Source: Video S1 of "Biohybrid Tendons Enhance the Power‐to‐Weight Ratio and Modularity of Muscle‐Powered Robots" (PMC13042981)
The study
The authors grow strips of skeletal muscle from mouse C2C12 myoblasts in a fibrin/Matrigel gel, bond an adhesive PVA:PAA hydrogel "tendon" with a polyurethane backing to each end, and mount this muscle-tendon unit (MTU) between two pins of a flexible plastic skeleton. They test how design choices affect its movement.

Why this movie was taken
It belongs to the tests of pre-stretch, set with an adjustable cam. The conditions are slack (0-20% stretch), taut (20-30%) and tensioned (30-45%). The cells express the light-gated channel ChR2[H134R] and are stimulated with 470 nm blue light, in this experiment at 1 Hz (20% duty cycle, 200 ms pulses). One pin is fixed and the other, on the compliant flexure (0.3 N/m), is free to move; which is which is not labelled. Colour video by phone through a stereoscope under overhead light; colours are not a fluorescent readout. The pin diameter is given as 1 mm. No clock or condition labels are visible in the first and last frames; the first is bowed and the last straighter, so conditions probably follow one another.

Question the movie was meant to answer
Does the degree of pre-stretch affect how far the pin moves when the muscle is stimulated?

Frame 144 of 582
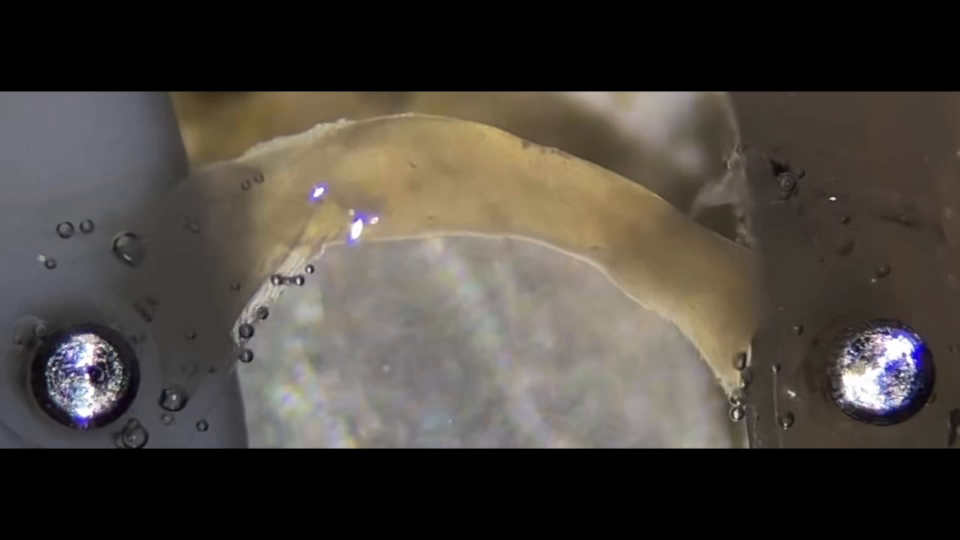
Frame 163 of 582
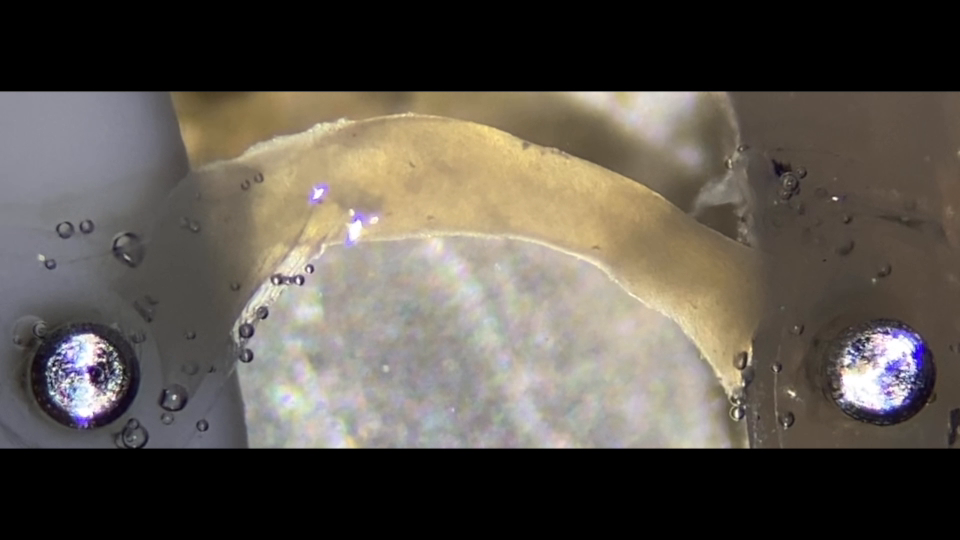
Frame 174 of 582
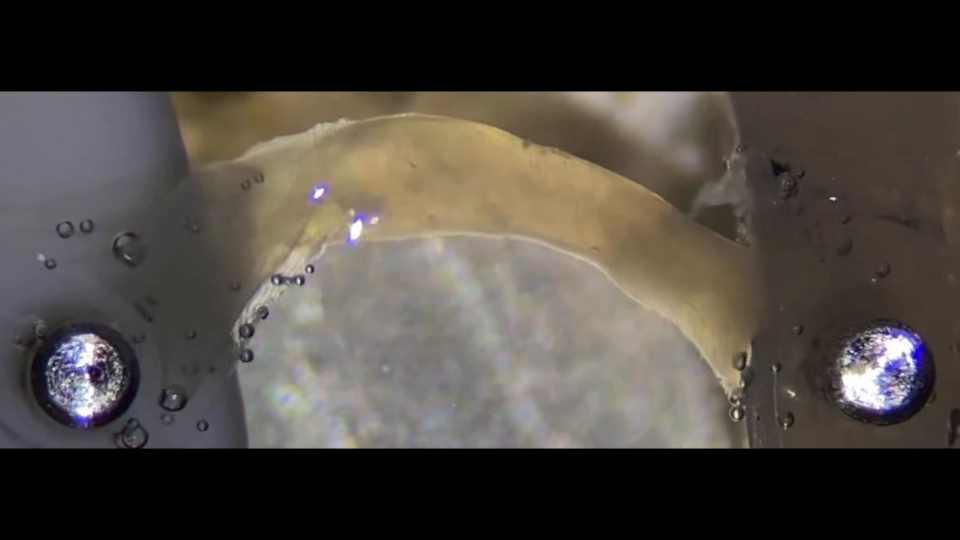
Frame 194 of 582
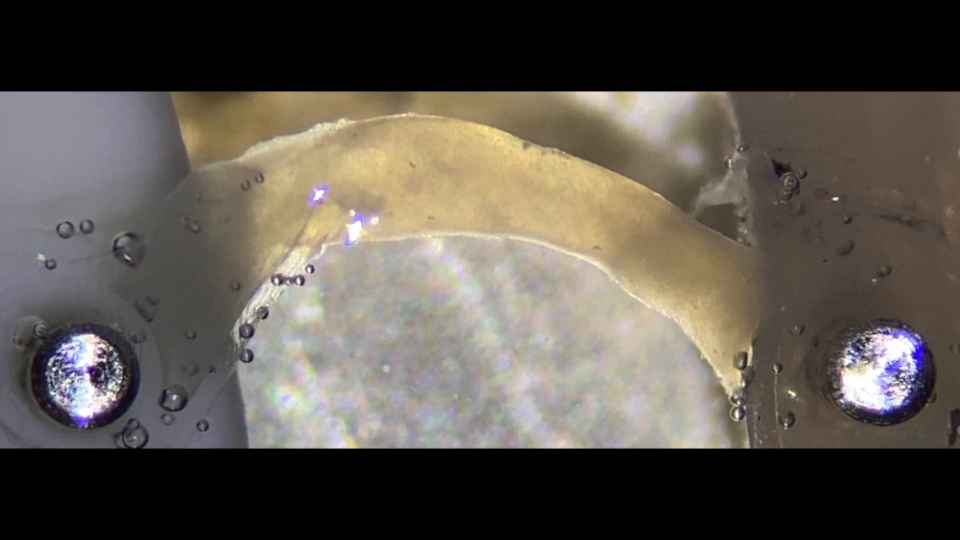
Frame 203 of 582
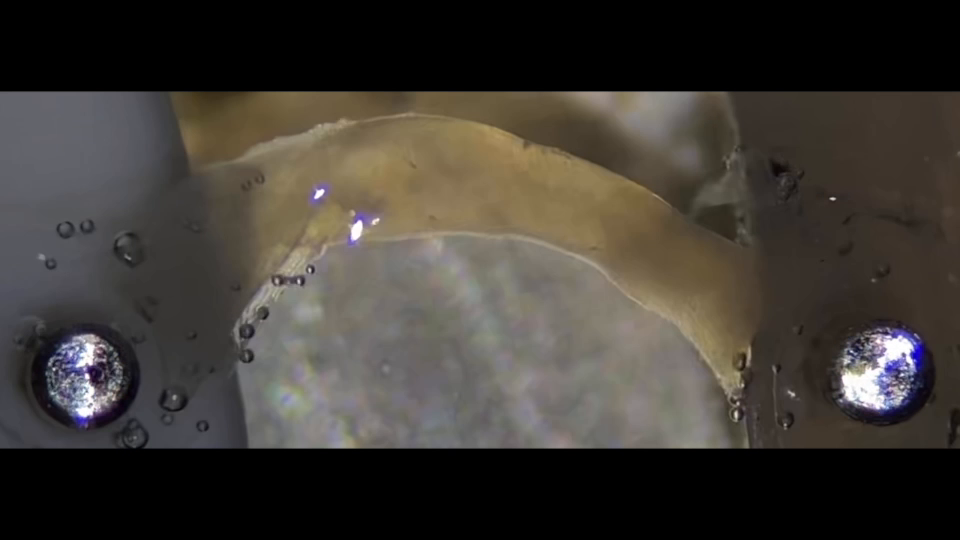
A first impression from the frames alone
The two hydrogel tendons deform very unequally under what should be the same muscle pull. Seen (measured in the notes): at peak, marks beside the arch on the moving tendon travel about 54 µm while its pin moves 16 µm, so that sheet deforms by roughly 38 µm relative to its pin. Marks on the opposite tendon shift only about 5 µm against a still pin. Established mechanics: a strip loaded only at its ends carries nearly the same tension to both, so a compliant flexure explains the pin's movement but not the extra deformation of one sheet. Inference: the tendons differ in stiffness, backing, bond area, hole fit or moment arm, or the strip is held along its length near the fixed end. One weak tendon could then set most of the lost motion, rather than slack in the muscle. Marks may not sit at matching places on the two sheets.

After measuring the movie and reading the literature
Slack muscle swivels its tendons unequally
In one filmed slack engineered muscle, both gel tendons turned slightly around their pins in mirror-image directions in all five twitches measured, about 2.4 times more at the movable pin, so the unequal motion looks mainly like turning rather than one soft tendon stretching.

Three decisive tests are missing: reversing the unit, clamping a slack tendon, and a side view. The claim below covers one slack clip of one unit.

In that clip a bowed muscle joins two clear gel tendons above the line between their pins. Each blue pulse moves the right pin about 17 µm while the left stays still. The arms' colours fit the paper's drawing, with the flexure at right. The first reader saw one tendon move far beyond its pin and the other hardly at all, and read this as unequal deformation under equal pull.

The numbers are largely there. The fastest right mark moves 54-56 µm, 38 µm beyond its pin; it is a glint, but neighbours move 37-46 µm. Left marks move 4-12 µm at peak, more than reported. Just after the pulse, at mirrored positions, the right moves more in 13 of 14 pairs, with a median ratio of 2.4 rather than seven or eight; one pair is reversed, and the pairs share some marks.

The explanation does not hold. Displacement grows with distance above each pin and turns downward on the muscle side, as in a swivel. In 5 of 5 pulses the right tendon turned one way (7.7 mrad on median images) and the left the other (3.2), against -0.2 to +0.3 before pulses. Stretch cannot account for it: at the published 500 N/m, 38 µm needs 19 mN, above the 8.3 mN mean breaking force, while the pin receives about 5 µN (arithmetic mine).

Some results go against a pure swivel. It leaves 18-43% of the motion unexplained, fits less well before marks are selected, and on the right an affine fit does better. Tilt, tab bending, hole play or marks on the plastic arms must add something.

In the taut clip the right turned 3.0 mrad and the left showed no clear rotation. Video S2's movable end turned 1.2 mrad in 4 of 4 pulses with a weak fit, perhaps in the same unit. No other movie shows both ends closely enough. That pre-stretch reduces swivel is thus one clip against another, and that swivel costs pin movement is untested.

The authors named slipping and rotating, clamped tendons on the stiff gripper, saw no significant change and suggested pre-stretch as the reason. Their model has only axial springs. What remains new is a direct measure in a slack unit, where they did not look. It is mainly a mounting effect.

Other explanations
1. One tendon is axially softer: under 0.05 as the main cause. For: unequal motion; apparent +0.6% strain in an affine fit. Against: force scale wrong by orders of magnitude; rotational pattern in 5 of 5 pulses.
2. Out-of-plane tilt or curl, or in-plane bending of the 1 mm tab: about 0.25 as the main contributor, likely as a minor one. For: residuals, the fast glint, R2 0.57-0.82. Against: most motion fits one in-plane angle. Needs a side view; cannot be run.
3. Marks partly on the skeleton arms, not the tendon: about 0.4 as a contributor to the ratio. For: the straight-edged sheets seem to be the plastic arms, and the tendon is a clear 3 mm ring with a 1 mm tab; some right marks move with the pin. Against: mirror-image motion at both ends.
4. Tracking, light change or camera motion: under 0.03. Pre-pulse controls are near zero and the left pin is still.
5. Cause of the asymmetry: left tendon held by friction or wet adhesion (about 0.35), different hole fit or attachment angle, or the compliant pin. None tested.

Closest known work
Nearest: PMC13042981 (source, opened). Same device; it anticipates tendon slipping or rotation and links its absence to pre-stretch. It differs in testing gripper output with and without a clamp, not tendon angle, slack units or the two ends. What is left as new: a direct measure of mirror-image, unequal swivel in one slack unit.
PMC12266124 (opened, keyword passages): bioprinted muscle with fibroblast anchors; shows anchor-pillar deformation during contraction and states contact forces with anchors were not simulated. It differs in cellular anchors, and the passages read contain no pin rotation or two-end comparison.
PMC13658790 (listed in search, not opened): muscle-scaffold co-design.
Three searches listed nothing closer.

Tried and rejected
Blue-frame fits were rejected for low correlation and jumps on the left. The first sparse fits, including skeleton and far-side marks, supported rotation less well (R2 0.28 left, 0.58 right at onset+7; affine 0.32 and 0.76). Glint and far-side marks were then excluded; right rotation hardly changed (7.5 to 7.7 mrad) while its R2 rose from 0.72 to 0.82, so part of that rise comes from selection. Scripts that failed or printed nothing were not used.

